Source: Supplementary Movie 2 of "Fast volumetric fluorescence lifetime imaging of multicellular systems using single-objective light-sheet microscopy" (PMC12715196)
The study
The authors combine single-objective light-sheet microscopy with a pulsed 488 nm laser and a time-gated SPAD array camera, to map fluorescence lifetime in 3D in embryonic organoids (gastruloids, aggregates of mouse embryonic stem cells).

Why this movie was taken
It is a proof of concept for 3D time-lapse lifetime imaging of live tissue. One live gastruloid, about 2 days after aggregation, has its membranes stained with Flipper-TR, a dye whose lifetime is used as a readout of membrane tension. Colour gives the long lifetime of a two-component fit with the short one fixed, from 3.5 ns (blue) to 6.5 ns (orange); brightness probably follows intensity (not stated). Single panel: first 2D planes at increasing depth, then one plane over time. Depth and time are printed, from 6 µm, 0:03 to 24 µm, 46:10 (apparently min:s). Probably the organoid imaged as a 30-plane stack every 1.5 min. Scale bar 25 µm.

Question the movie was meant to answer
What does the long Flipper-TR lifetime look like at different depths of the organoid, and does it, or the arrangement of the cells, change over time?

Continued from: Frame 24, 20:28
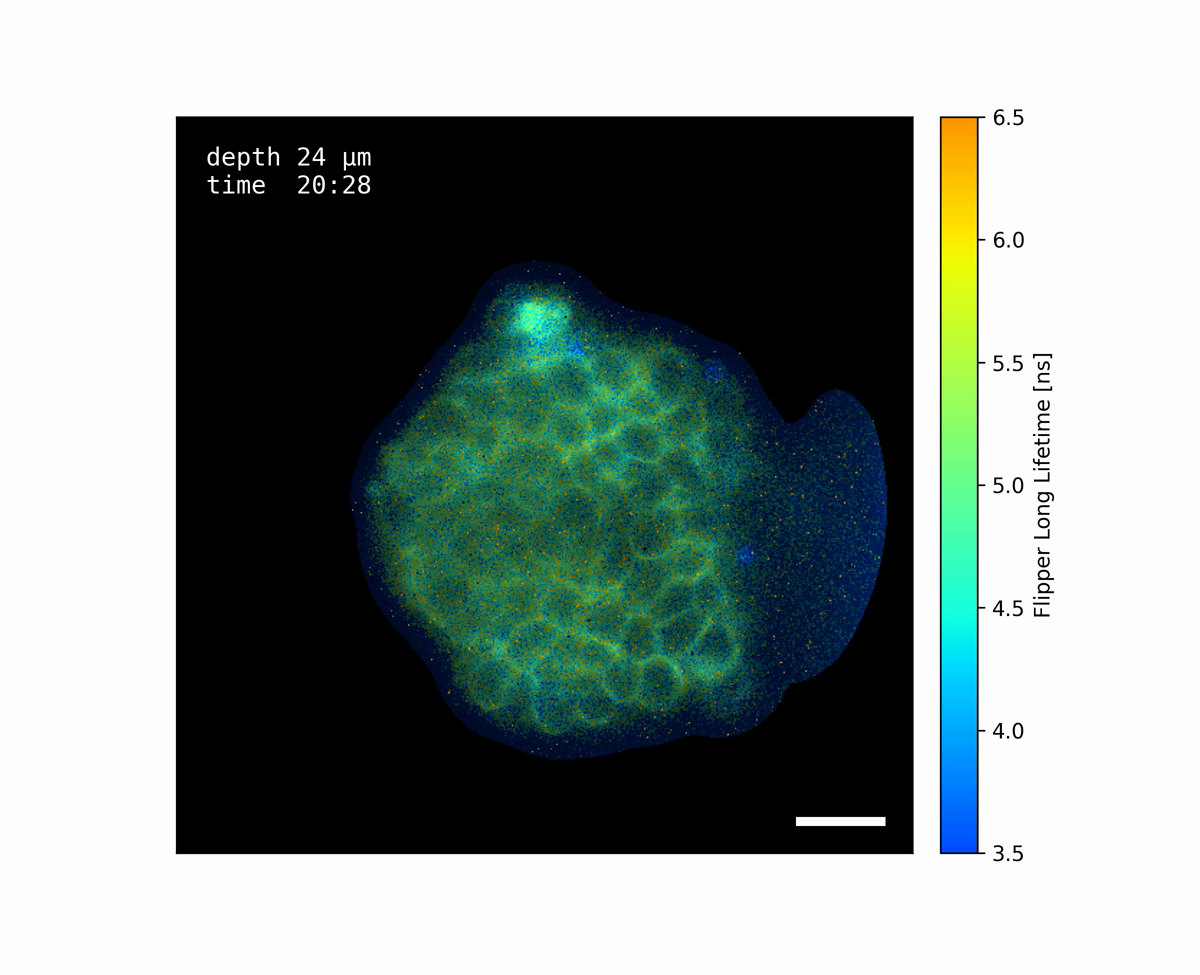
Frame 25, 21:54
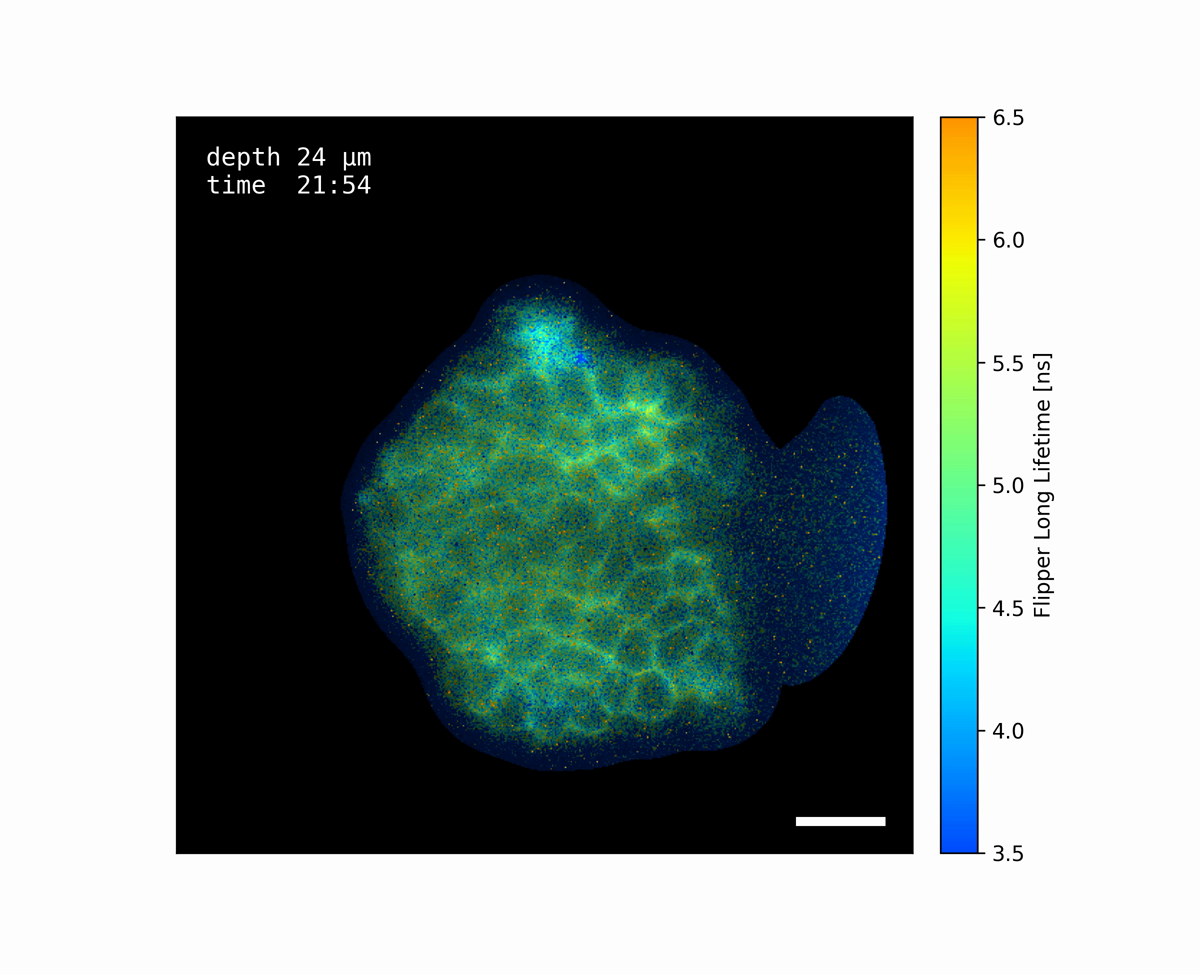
The gastruloid shifts and probably tilts, so a different layer of cells enters the plane within about a minute and a half. The pole with the compact body and the opposite pole both move 3 to 4 µm in the same direction, which is drift. Cells on the flank away from the outgrowth keep their pattern, and the contact chain near the opposite pole moves with the tissue. Toward the outgrowth, however, a large rounded cell gives way to smaller polygons, and two marginal puncta disappear. Neighbour exchange across so many cells would be unusually fast, so uneven movement through depth is likelier.

The pattern now fits best the tissue first seen at about 18 µm, so the plane is cutting shallower cells. The body also loses its bright core, leaving a diffuse patch near 4.4 to 4.6 ns with a small low-lifetime spot beside it, much as it looked at 12 to 14 µm in the depth scan. It has probably left focus rather than been cleared.

Most contacts read 4.7 to 5.2 ns, with a median near 4.9, and the brighter ones beside the body's pole about 5.0. The slow fall continues. Contacts at 18 µm read about 5.2 ns in the first scan, so the new section does not account for it.

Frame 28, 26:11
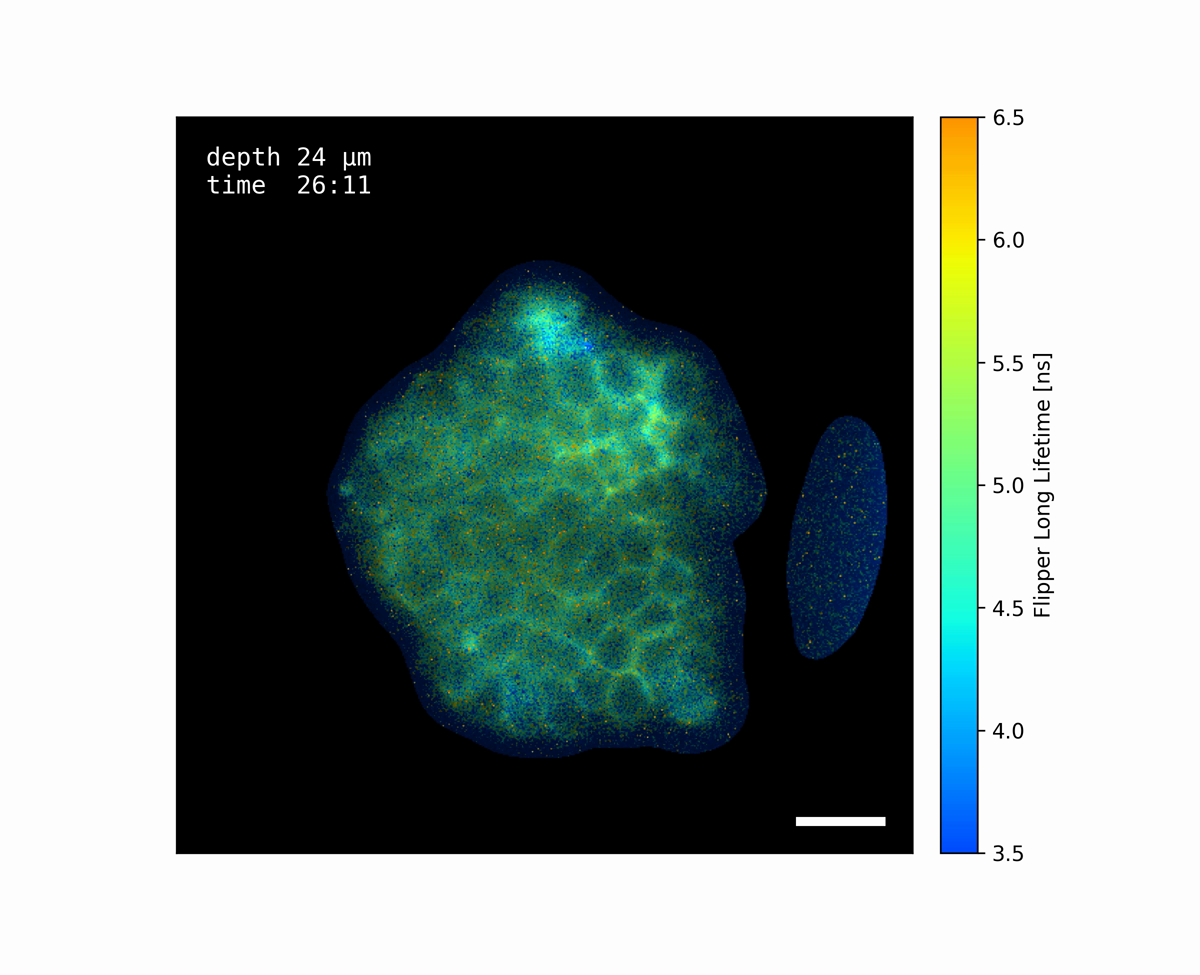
The gastruloid turns again, in a short step rather than steadily, while its cells travel mainly as a connected group. Mostly between 23:19 and 24:45, cells near the opposite pole move 6 to 7 µm sideways, but the body's pole moves hardly at all in that direction. This fits a turn of about 4° plus drift, probably as a loosely held aggregate settles. The vertex above a rounded cell there keeps its branches, so neighbours seem to stay joined. Contact spacing also widens by about 2%.

The plane probably still cuts shallower tissue. A rounded cell outline becomes clear beside the body, bright contacts line the nearby flank, outlines around the opposite pole fade, and a notch opens on the flank facing the outgrowth, where a cleft lay in the outer planes of the depth scan. Cortical remodelling could contribute, but such patchy changes during movement favour sampling.

Contacts edge down to about 4.6–5.1 ns, and the bright ones to about 4.8–4.9 ns. In cultured cells, repeated illumination of Flipper-TR caused blebbing but slightly raised its lifetime (PMC12922593), so photodamage of that kind would not readily explain a fall. The cell-free outgrowth's apparent detachment reflects a background boundary, not shed tissue: its outer edge has stayed fixed while the tissue moved.

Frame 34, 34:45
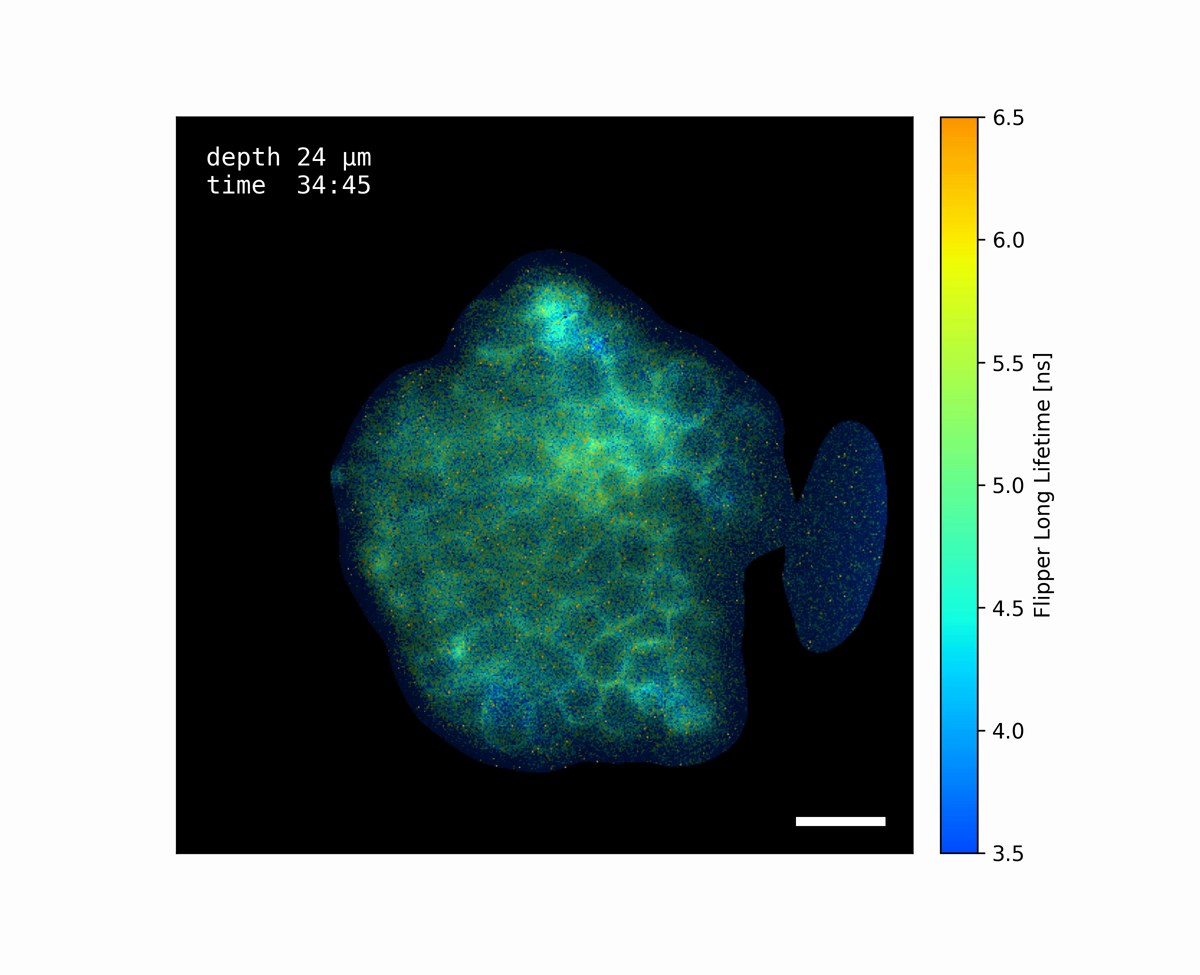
Most cells keep their neighbours while the tissue goes on spreading, and the section wanders through depth. Contact spacing grows by about 3% by 33:19, and the pole-to-pole length by about 7 µm over the interval, so swelling or flattening continues. Meanwhile the body at the pole regains a bright core near 4.75 ns by about 30 min, then blurs again to 4.4–4.5 ns, as expected if the aggregate moves up and down through the plane.

A large rounded cell, up to about 17 µm across, is already visible beside the bright branched contact on the flank facing the outgrowth and gradually becomes clearer. Between 33:19 and 34:45 that contact breaks into a blurred mesh and the flank's edge lies several micrometres further out. This local change in under 90 seconds fits tilt or drift bringing another layer in. Rounded cells may be preparing for mitosis or weakly compacted, but none divides.

Contacts fall slowly from a median near 4.9 to 4.7 ns, while an interior patch stays near 5.0 ns. A low-lifetime area near 4 ns appears by a rounded cell at the opposite pole. This unevenness means no single tissue-wide value describes the membranes, though most share the decline. The outgrowth's edge rejoins the tissue without cells crossing, supporting a background boundary.

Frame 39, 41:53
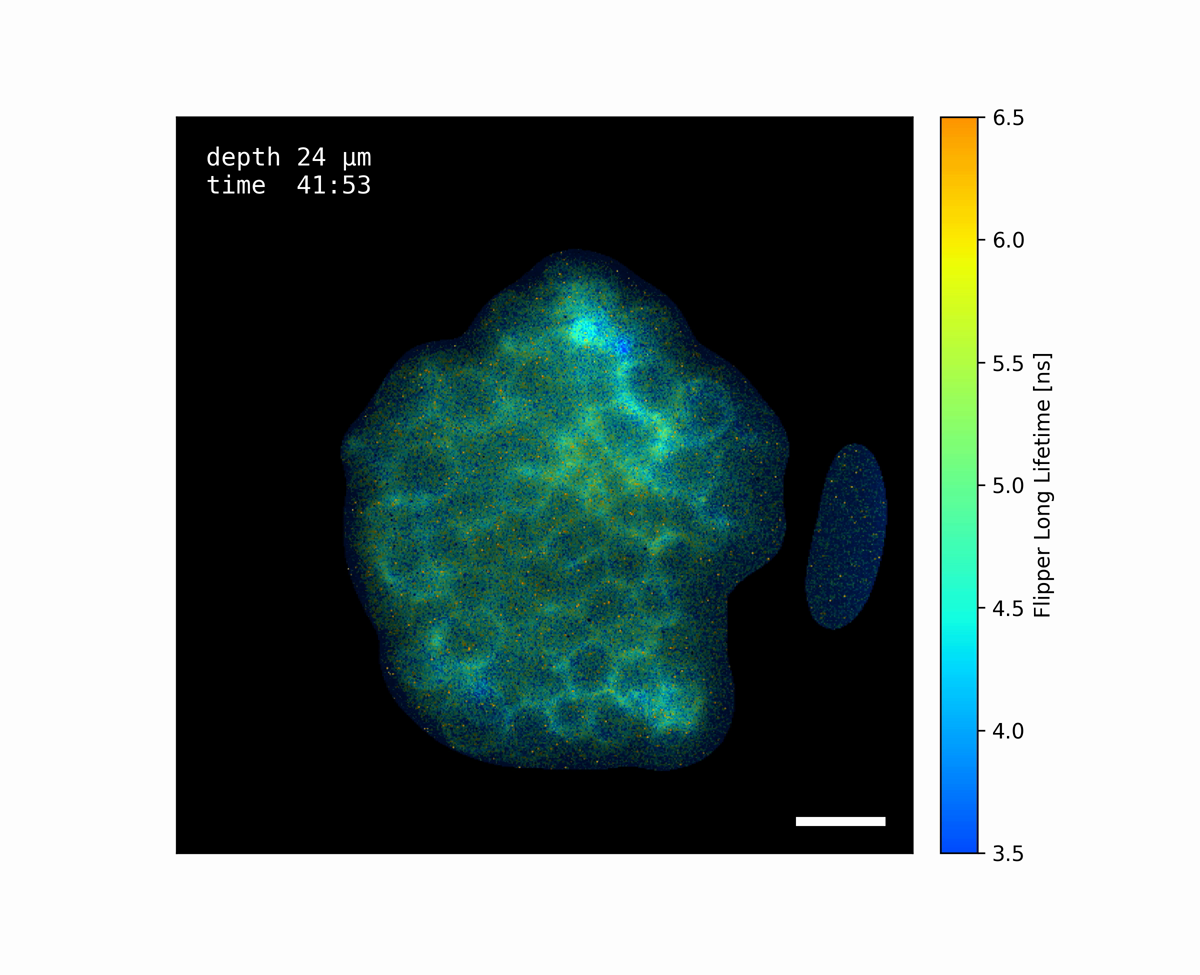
The gastruloid turns by about another 6°, with its cells moving as a connected group. The body's pole swings about 6–8 µm one way and the opposite pole about 3 µm the other, while the two flanks shift oppositely along the pole-to-pole axis, as expected for rotation. The spreading has essentially stopped: contact spacing no longer grows measurably. Rounded cells on the flank facing the outgrowth travel with their surroundings, and none divides.

A depth change adds to this between 37:36 and 39:02. The body at the pole, which had brightened to about 4.8 ns, fades and leaves a smaller spot nearby at about 4.4–4.5 ns, while the blurred mesh sharpens into a bright contact wrapping a rounded cell. So the contact had not broken at 34:45; it had probably left focus. Rounded outlines also become clearer along the far flank and near the opposite pole.

Most contacts stay near 4.4–4.9 ns, with a median easing only from 4.7 to just under 4.7, and the interior patch near 5.0 ns. The earlier decline has nearly levelled off, at about the time the spreading ends, but neither change shows recovery. That coincidence could reflect one process, or two that happen to slow together.

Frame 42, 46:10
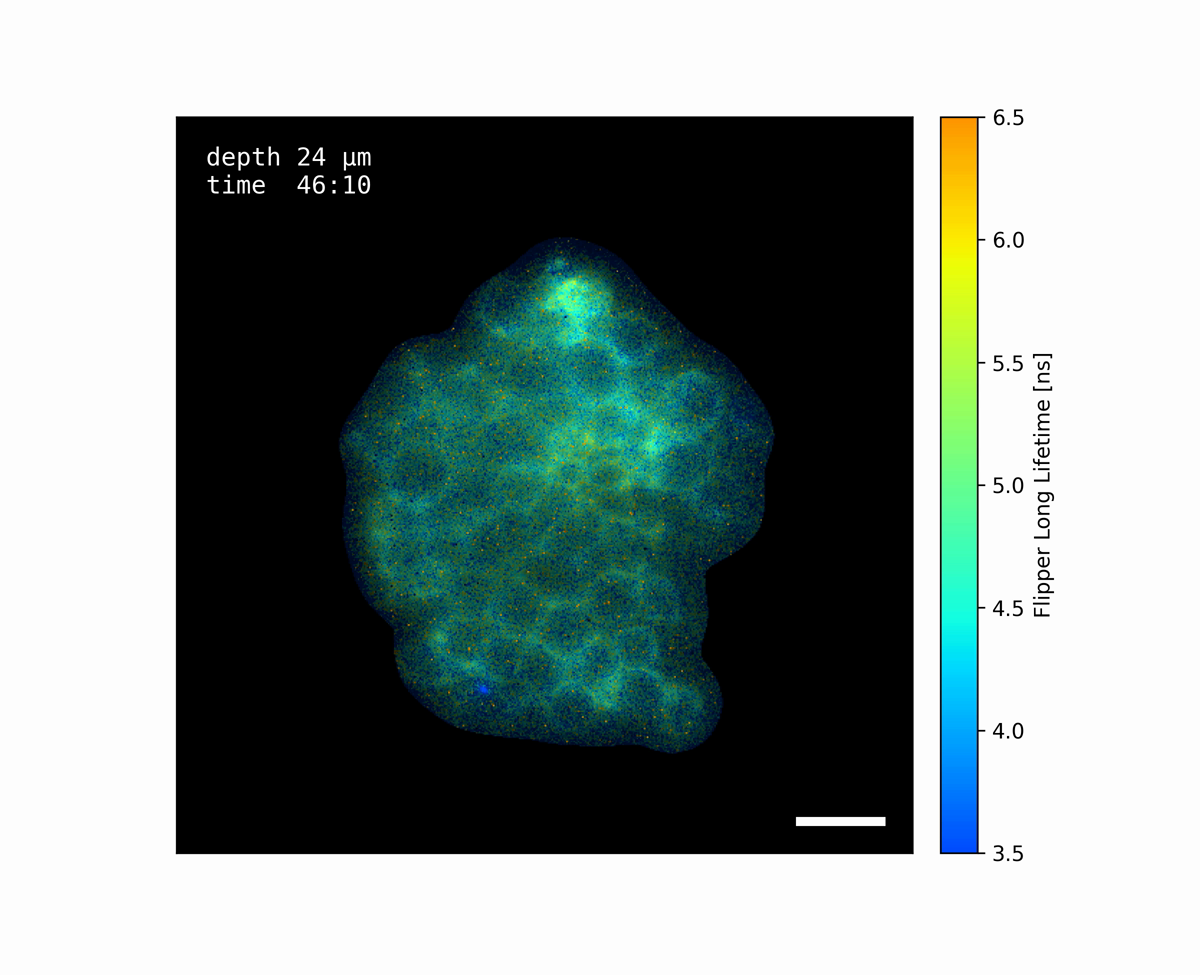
The gastruloid shifts through the plane once more, in a single step between 43:19 and 44:44, and then nearly holds still. It turns back by about 3.5°, and a bright body reappears at the pole in almost the place and at the lifetime, about 4.8 ns, that it had at 37:36. It is therefore probably the same body returning to focus, not a new one. The bright contact loses its wrapped shape, and near the opposite pole a blurred cluster gives way to a rounded cell in a small lobe. So many simultaneous changes favour a new section over active cell movement. The section also narrows, by about 2 µm across its middle and about 11 µm near the opposite pole, so continued spreading is not supported. No division is evident.

Most contacts stay near 4.4–4.9 ns, with a median just under 4.7, so lifetime ends about 0.5 ns below its early value near 5.2. The body, in contrast, reads as it did when first in focus. The decline therefore belongs to the cell contacts rather than to every dye-stained structure, although the bright body is also the least sensitive to background. The outgrowth shrinks and vanishes without leaving cells, as expected if it was faint background falling below the display cutoff.

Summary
A gastruloid at this stage holds together because cadherin adhesion joins cells whose actomyosin cortices pull on their shared contacts. Flipper-TR reports the lipid packing of those membranes, which tension and lipid composition both influence. From 0:03 to 0:23 the depth scan shows a lobed surface at 6 µm merging into a solid, polygonally packed tissue by 16–20 µm, without a clear lumen. At the plane then followed, cells keep their neighbours and contacts stay near 5.2 ns until about 8 min. Contact lifetime then falls gradually, to about 5.1 ns by 14:45, 4.9 by 26:11 and just under 4.7 by about 40 min, where it levels off. Over much the same time the tissue spreads in the plane by roughly 10%, with cells moving apart together, until about 35 min. It also turns and drifts, notably around 16–22, 23–25, 33–36 and 43–45 min, so that shallower tissue enters the plane. By 46:10 large rounded outlines and a notched margin are visible. No division or neighbour exchange is clearly seen.

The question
The movie answers the question partly. For depth, contacts read about 4.8 ns at 6 µm and 5.0 at 10 µm, then a constant 5.2 from 14 to 20 µm (0:15–0:23). The low outer values probably come from grazed surfaces and short-lifetime background, so no gradient is shown inside the tissue. For time, lifetime falls by about 0.5 ns. The aggregate's movement through depth does not explain this: by 19:02 the cells in view match those first seen at 20 µm, which then read 5.2 ns and now about 4.9–5.0. The movie cannot say whether tension fell, because altered lipids, internalised dye and a fit biased by background in weaker signal remain possible. Visible cell arrangement changes too, but mostly through spreading, turning and movement in depth; active rearrangement is neither shown nor excluded.

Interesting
First, the lifetime falls while the tissue spreads. In other cells, swelling that raises tension increases lipid packing reported by Flipper-TR (PMC12657936), and hyperosmotic shock lowers its lifetime by about 0.4 ns (PMC12922593), so simple swelling predicts the opposite. Light damage with this dye slightly raised lifetime in cultured cells (PMC12922593), so it is not an obvious cause either. Loosening adhesion and cortical tension, letting the aggregate relax outward, would fit both changes. Confidence in the decline and spread is high, in loosening low. Tests: registered whole-stack lifetimes with background-corrected fits, a sparsely illuminated control, and osmotic shock or myosin inhibition for calibration.

Second, a compact body at one pole reads about 4.7–4.9 ns whenever its bright core is in focus, from 0:26 to 46:10, and 4.4–4.5 ns when it blurs. It does not share the contacts' decline, so a drift of the instrument is an unlikely cause; its brightness, however, protects it from background. It could be a dying cell being expelled, with disordered or internalised membrane. Confidence is high that its lifetime is stable, low on its identity. Tests: annexin V or a caspase-3 reporter, followed in 3D.

Third, elongated cells point toward a bright focus near 16 µm (0:18), like a rosette of cells leaving naive pluripotency. Its lifetime is only slightly above its surroundings, so crowded membranes could explain the brightness. Confidence is low. Tests: staining for podocalyxin, Par6 or ZO-1, and following the focus for several hours for lumen opening.

